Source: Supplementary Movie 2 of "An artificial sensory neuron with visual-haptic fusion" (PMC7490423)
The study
The authors build an electronic device with a photodetector ("visual") and a pressure sensor ("haptic") feeding one synaptic transistor through an ionic hydrogel cable. The change in transistor output current is converted linearly to a voltage between 0 and 1.0 V and applied to cultured muscle cells on interdigital gold electrodes coated with polypyrrole. The cells are mouse C2C12 myoblasts differentiated into myotubes for 5 days.

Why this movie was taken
It is one of three movies with different intervals between the light stimulus (about 250 ms) and the pressure stimulus (about 350 ms); the others use -1000 and 0 ms. Here the interval (haptic minus visual time) is -100 ms, so pressure comes first. An opening title card shows this timing and labels it approximately synchronous. The following greyscale view, probably phase contrast, has no fluorescent marker described. "GND" (left) and "+" (right) mark the ground and positive sides; the white cross is not explained. Which region is filmed, the scale, frame interval and exact stimulus onset are not given.

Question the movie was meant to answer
Do the myotubes move when the two stimuli are 100 ms apart, and if so where, when and in which direction?

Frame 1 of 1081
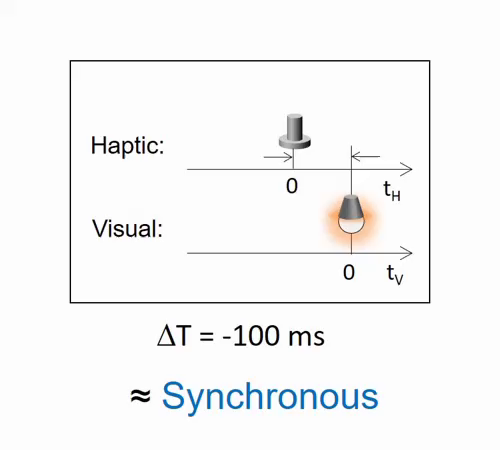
The living part of this system is a culture of mouse C2C12 myotubes, multinucleated fibres formed by fusion of myoblasts and here differentiated for 5 days. In skeletal-type myotubes generally, a sufficient depolarisation opens sodium channels and moves the voltage sensor Cav1.1, which opens the ryanodine receptor RyR1 (PMC8258685); calcium leaves the sarcoplasmic reticulum, myosin pulls on actin, and the fibre shortens until SERCA pumps the calcium back. C2C12 myotubes in ordinary culture generally stay immature, with little sarcomere structure or contractility (PMC4650824), so some here probably twitch weakly or not at all.

These myotubes have no nerve. The synaptic transistor stands in for one, merging light and pressure signals into up to 1.0 V on polypyrrole-coated gold electrodes. The card places pressure 100 ms before light; with stimuli of about 350 and 250 ms, the two should overlap for the whole light pulse, so their signals can probably sum. The test is whether that summed output crosses the threshold for contraction. Movement alone would not prove it, since cultured myotubes can twitch spontaneously and passive neighbours can be dragged along.

No cells are visible yet, so this frame sets only the stimulus timing; the myotubes' resting state, alignment and any spontaneous activity remain unknown.

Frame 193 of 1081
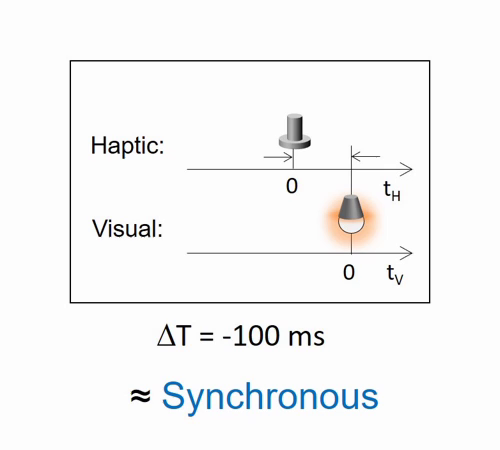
The myotubes are still out of view, with only the stimulus-timing card shown, so this interval says nothing about whether they are resting, twitching spontaneously or responding. The card's duration is not physiological time either: the 100 ms interval is a diagram, and no stimulus can be said to have reached the cells yet.

In skeletal muscle, Cav1.1 is thought to open RyR1 through direct mechanical coupling, with RyR1 using it as its voltage sensor rather than waiting for calcium entry (PMC8258685). If these myotubes have assembled that coupling by day 5, an effective pulse should probably produce shortening within tens of milliseconds, but a still period before stimulation will be needed to tell this from spontaneous activity.

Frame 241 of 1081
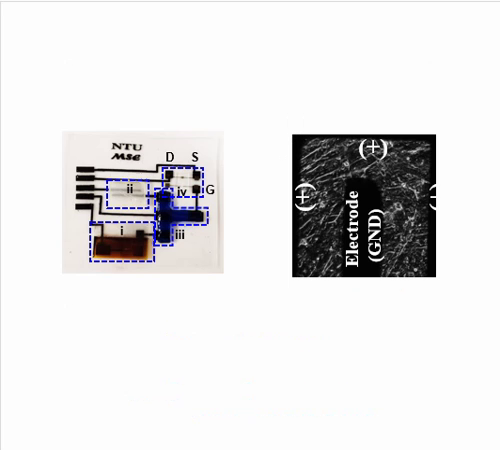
The muscle culture now comes into view beside the device that drives it: many elongated cells, consistent with myotubes, fill the gap between a ground electrode finger and the positive sides around it. No nuclei are resolved, so fused myotubes cannot be told from stretched single myoblasts. Beside and above the finger on its left, many fibres share an oblique direction; on its right they are less orderly and mixed with rounder cells, probably unfused or detached.

This layout matters because a field across the gap should depolarise membrane facing ground, the cathodic side, and acts more strongly on cells lying along it than across it. Polypyrrole generally lowers electrode impedance, so more of a sub-volt pulse should reach the medium. Responses may therefore vary with each fibre's maturity, angle and distance from the electrode.

This one view shows no contraction and cannot establish a resting baseline.

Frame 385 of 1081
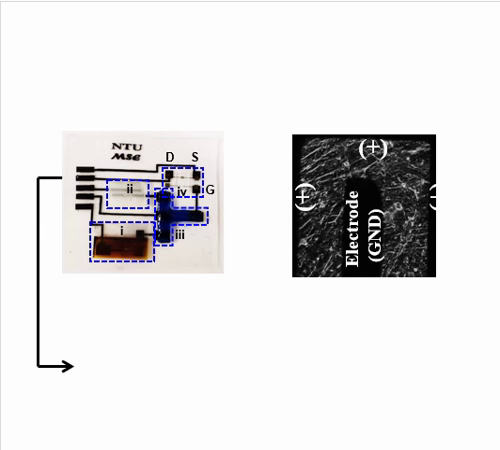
The muscle cells do not visibly change: each fibre keeps the same shape and position around the ground finger. Because this view is part of an animated schematic and is probably a still picture, it cannot serve as the resting baseline or show that the cells failed to respond.

What is added is the route of the command: an arrow grows out of the device, level with the lead that seems to serve the transistor's drain (D), and ends in empty space before reaching the cells. It probably stands for the output current on its way to conversion into voltage.

In a body, a motor neuron fires all-or-none spikes and releases acetylcholine onto muscle receptors. Here the conversion is linear, so a larger fused signal gives a larger voltage rather than more spikes. Any sharp threshold at the muscle step would then probably come from the myotubes' own sodium channels and Cav1.1, and would differ between fibres.

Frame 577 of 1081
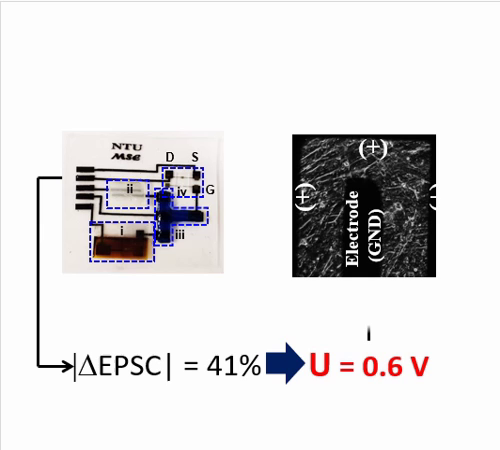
The myotubes' command now has a size: the transistor's 41% change in "EPSC" becomes 0.6 V, supporting my reading of the arrow as output current. In a real neuron, an EPSC is inward current through receptor channels; here the name is borrowed for transistor current. The figure shows neither its time course nor whether pressure and light added together, which needs the single-stimulus values.

The muscle membrane will feel only part of 0.6 V, because some drops at the polypyrrole surface and some across the medium. Even so, each fibre end facing ground probably needs only tens of millivolts of depolarisation to open sodium channels and move Cav1.1, so contraction is plausible in long, well-aligned fibres and less likely in short or immature ones.

A line starting from the voltage toward the culture has not reached it, and the cells, probably still a photograph, do not change. No response has been tested yet.

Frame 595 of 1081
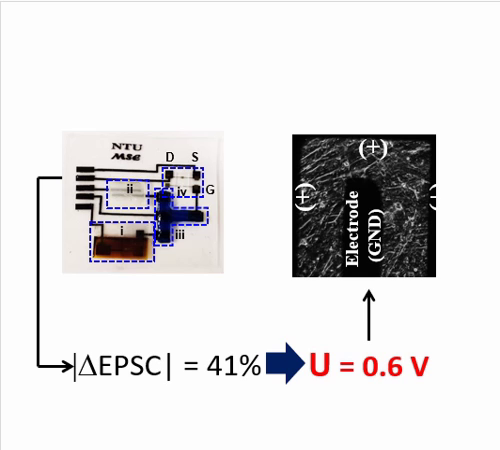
The schematic now brings the 0.6 V command to the muscle culture: the arrow is completed just short of it. The cells do not change, which fits a still photograph, so this marks where the voltage goes and not when a pulse arrived or whether any fibre was excited.

The electrode layout suggests what to look for next. With positive sides on three sides of the ground finger, the field should fan out around it, so fibres beside it and beyond its tip meet it from different directions. A contracting myotube pulls along its own axis, whatever the field direction, and should then relax back as calcium is cleared.

There is also a passive alternative. Polypyrrole can swell or shrink as ions enter and leave it at sub-volt potentials, and could tug on attached cells; that would probably be strongest at the electrode edges and shift neighbouring cells together.

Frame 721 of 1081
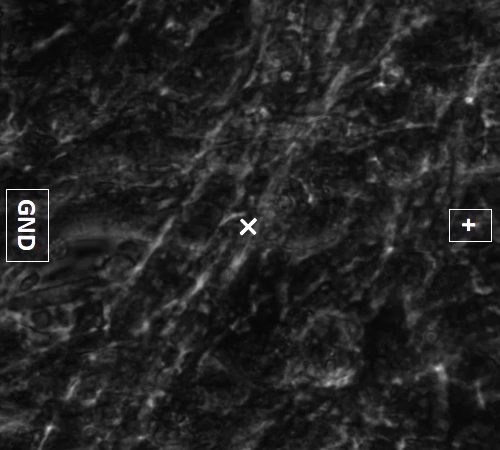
The living culture itself is now in view, a dense, overlapping sheet of muscle cells between ground and the positive side. Many long, narrow profiles, probably myotubes, run obliquely across the gap, and near ground a broader, smooth spindle with oval outlines beside it lies closer to the field direction. The ovals could be nuclei, vacuoles or small rounded cells, so fusion is still not proven.

For the oblique fibres, only part of the field acts along their length, and the end nearer ground should depolarise. If they contract, they should shorten along their slanted axis, whereas electrode swelling would more likely push or pull cells across the gap. Because the sheet is crowded, an active fibre will probably drag quiet neighbours through shared adhesions and matrix.

The change from the schematic is a change of view, not a cell response. This one frame cannot tell rest from contraction; the cross may serve as a fixed reference for later displacement.

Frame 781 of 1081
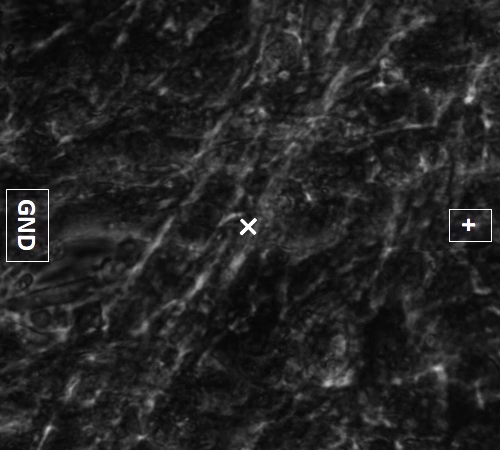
The long muscle fibres are already moving: they begin a slow, shared slide toward ground. Relative to the cross, oblique fibres on both sides shift by almost 0.2% of the view's width, roughly a tenth of a fibre's own width, while keeping their slant. No fibre darts and recoils, so there is no visible twitch. Neighbours travelling together and nearly along the field, not down their own slanted axes, suggests that they are carried, either by tension elsewhere in the sheet, by the electrode coating, or by drift of the whole culture.

The clearest local change is in a rounded cell or cluster on the positive side. Its ring-like outline fades while a phase-bright oval appears inside, grows and persists. This does not look like a twitch followed by relaxation. A membrane bleb or swelling vacuole is possible, but a cell rolling or rising through focus would look similar. Near ground, one small oval moves toward the electrode much farther than the fibres around it, so it is probably loosely held.

Without a marked stimulus onset or a still period beforehand, neither the slide nor the cell changes can be attributed to the 0.6 V.

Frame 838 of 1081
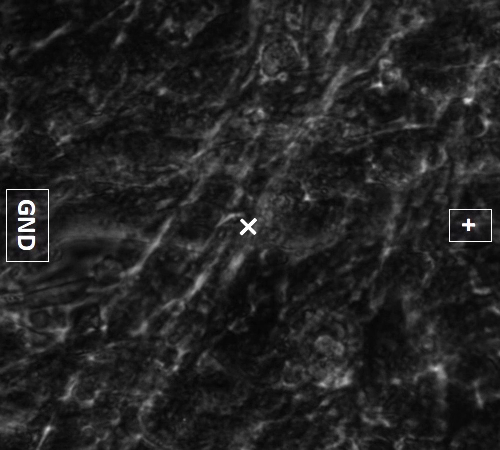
The muscle sheet keeps sliding toward ground at about the same pace. Fibres on both sides of the cross move by a further 0.15 to 0.2% of the view's width, the upper ones slightly more than the lower ones, with no recoil. If the culture were only being carried rigidly, all parts should move equally, so the small difference hints that the sheet is being deformed as well; over this one interval it is too small to be sure.

Rounded cells change more obviously. In the one noted earlier, the single phase-bright oval gives way to a two-lobed centre inside concentric outlines, and this form persists. That weakens a simple swelling vacuole and fits blebbing, internal rearrangement or rotation, although such concentric outlines can also be diffraction rings from a cell out of focus. Another round outline sharpens beside the oblique fibres above the cross. These cells are probably unfused, weakly attached or dying, though a small focus shift could reveal them too. Near ground, the loose oval continues toward the electrode, briefly brightens inside and fades, as a detaching cell or one leaving focus would.

These scattered cell changes share no direction; the fibre slide does. Only the slide is a candidate for a mechanical response.

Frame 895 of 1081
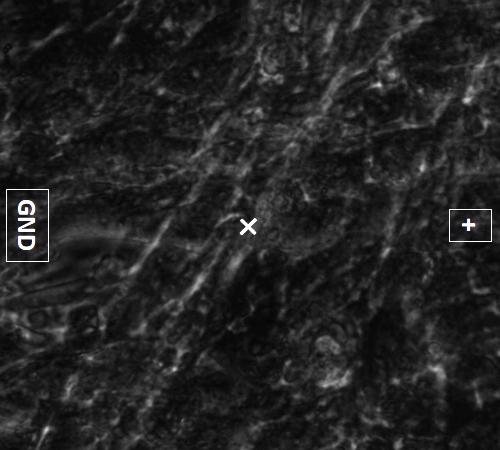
The fibres continue their steady slide toward ground, again by 0.15 to 0.2% of the view's width, and those above the cross again move farther than those below it. They keep their slant, and no twitch or recoil interrupts the movement. Steady creep fits slow, sustained tension or drift better than repeated calcium-driven twitches, which should let the sheet relax back between pulses. Individual fibres could still depolarise below the Cav1.1 threshold, or develop force that their adhesions hold in check; neither voltage nor calcium is reported here.

Near ground, the broad spindle and the small cells below it travel with the rest and change contour only slightly.

The rounded cells change gradually. On the positive side, the concentric outlines persist as partial arcs around a lobed core that largely keeps its form, while the round cell above the cross loses the clear rim on its far side. Slow cortical remodelling or rounded cells settling could do this, but similar changes in separate cells also fit a slight focus change.

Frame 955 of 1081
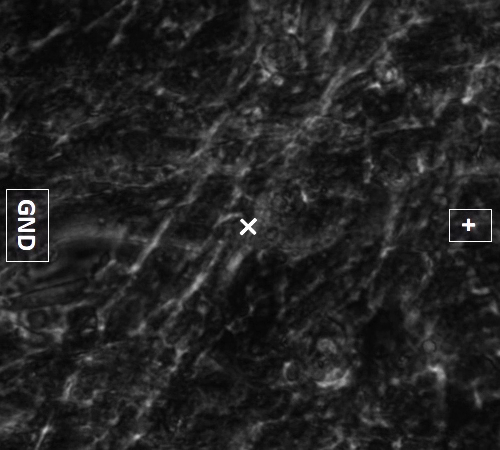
The long fibres still creep toward ground, the upper ones by about 0.2% of the view's width and the lower ones by about 0.15%, with no twitch or recoil. The small differences have kept the same sign through the view so far: the upper part of the sheet leads. A rigidly carried culture should not do this, so the sheet is probably being pulled unevenly or is unevenly anchored, perhaps on top of some drift.

The clearest local change is near ground, where a rounded, two-lobed profile beside the lower end of an oblique fibre first sharpens, then quickly gives way to a thin, angled edge running toward that fibre end. The fibre end moves no more than the creeping sheet, so this is not fibre shortening. A bleb retracting, or a loosely attached cell rolling or flattening, is probable.

On the positive side, the lobed cell's core shrinks while a small round body nearby sharpens. Fine texture also changes elsewhere, so a slight focus shift probably contributes. Neither change points to an electrical cause.

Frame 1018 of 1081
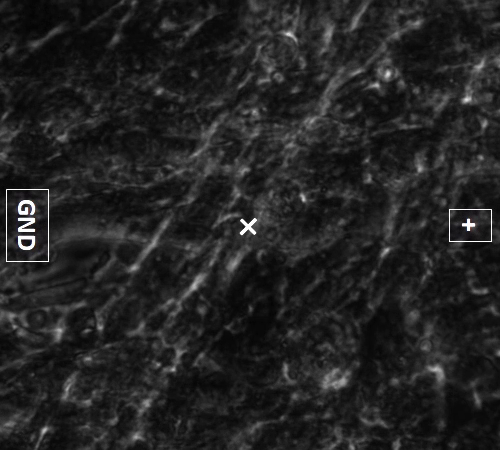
The fibres go on sliding toward ground but now a little more slowly, by about 0.13 to 0.16% of the view's width, with the upper fibres still ahead. Slowing without reversal means that whatever moves the sheet is weakening or meeting more resistance, while nothing yet lets it spring back. Elastic tension building in adhesions and matrix would do this, and so would a culture settling after a disturbance.

Near ground, the cell beside the fibre end is not simply one-way. A low, rounded profile rises next to the thin angled edge, stays for part of the interval, and subsides to leave the edge again. The neighbouring fibre end does not shuttle with it. A cell that swells and flattens, or moves through focus, explains this better than a fibre contracting and relaxing.

Other rounded cells change at different times. In the one well above the cross, inner bright folds give way to a small round body and the far rim brightens, then persists; on the positive side, the lobed core dims gradually and loses its outline only at the end. Local cortical remodelling is probable, but focus drift through cells at different heights could mimic the staggering.

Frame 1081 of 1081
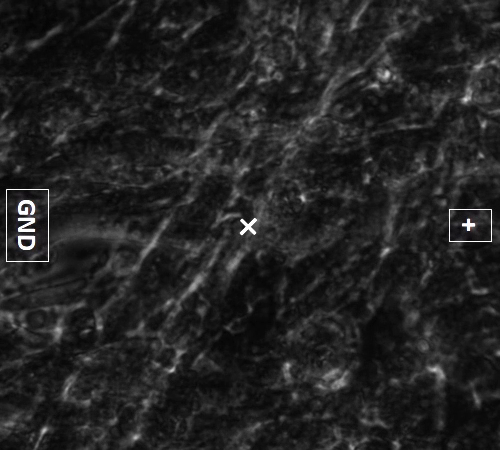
The muscle sheet's slide toward ground slows to its lowest pace, about 0.1% of the view's width in this interval, and does not turn back. From its first appearance the upper fibres have moved about 1.1% of the view's width and the lower ones about 0.8%, roughly half a fibre's width, keeping their slant. The sheet is slightly stretched along the field, by about 0.5%, but shows no shortening along the fibre direction. The filmed fibres are therefore probably being carried or pulled, with any contracting fibre lying elsewhere, and drift may add to it.

Near ground, the thin angled edge beside the oblique fibre gives way again to a rounded profile, larger than the earlier brief one, while the broad spindle's inner edges soften a little and the fibre's lower tip dims. Coming and going without matching movement of the fibre fits a bleb, a rolling cell or focus better than contraction and relaxation. The round cell above the cross loses its bright rim at about the same stage, which fits a shared focus change.

The movie therefore ends with a clear direction of movement, toward ground, but no twitch and no relaxation. Without stimulus onset, calcium or an unstimulated baseline, it cannot by itself be tied to the 0.6 V.

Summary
The system replaces a motor nerve with a synaptic transistor that merges pressure and light into one voltage for cultured C2C12 muscle cells. In such myotubes generally, enough depolarisation moves Cav1.1 to open RyR1 (PMC8258685); released calcium lets myosin shorten the fibre. Frames 1-193 give the timing, and frames 385-595 the command: a 41% current change becomes 0.6 V. These are schematic frames, not a resting baseline.

The living culture is in view from frame 721. From then on the whole sheet slides smoothly toward ground, evenly until about frame 955 and then more slowly. By frame 1081 fibres above the cross have moved about 1.1% of the view's width and those below about 0.8%, roughly half a fibre's width. No twitch or recoil appears, and the fibres do not measurably shorten along their own direction. Rounded cells change appearance throughout: one on the positive side becomes lobed, dims and regains a ring-like outline, and a profile near ground comes and goes.

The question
Yes, the myotubes move, everywhere in the view and toward ground, with the upper fibres leading. The movement is a slow one-way creep from frame 721 to 1081, not a beat. When it began relative to the stimulus is unknown, because stimulus onset, frame interval and a still period are not shown.

The companion movies, apparently of the same field, help. At -1000 ms (labelled 4%, 0.2 V) the sheet shows almost no net shift toward ground; at 0 ms (70%, 1.0 V) it slides the same way and farther, about 1.4% of the width above and 1.2% below. Displacement therefore rises with the labelled voltage, as expected if closer stimuli produce a stronger muscle response, and the authors describe the series as triggered contraction. With one run per condition, drift or polypyrrole swelling is not excluded. Neither voltage across the membrane nor calcium is reported, so contraction remains an inference.

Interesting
First, the sheet deforms as it moves: it stretches by about 0.5% along the field without shortening along the fibres, and its upper part leads. Pure drift should move everything equally, so an uneven pull from outside the view, or uneven anchoring, is probable; focus change could contribute. Confidence is moderate. Substrate-fixed beads, with and without blebbistatin, would separate active pull from drift.

Second, the creep does not relax within the movie. A twitch should recoil once SERCA clears calcium, so sustained tension, slow electrode swelling or drift fits better. Confidence is moderate. Calcium imaging with the voltage switched on, off and reversed would tell them apart: contraction should follow calcium, while electrode swelling should depend on polarity.

Third, rounded cells change more obviously than fibres and could be mistaken for responses. A round cell in a similar place also rearranges in the 0.2 V movie, where the sheet hardly moves, so these changes probably do not report contraction. Confidence is moderate. Myosin heavy chain and nuclear staining plus a viability dye would show whether they are unfused or dying cells.

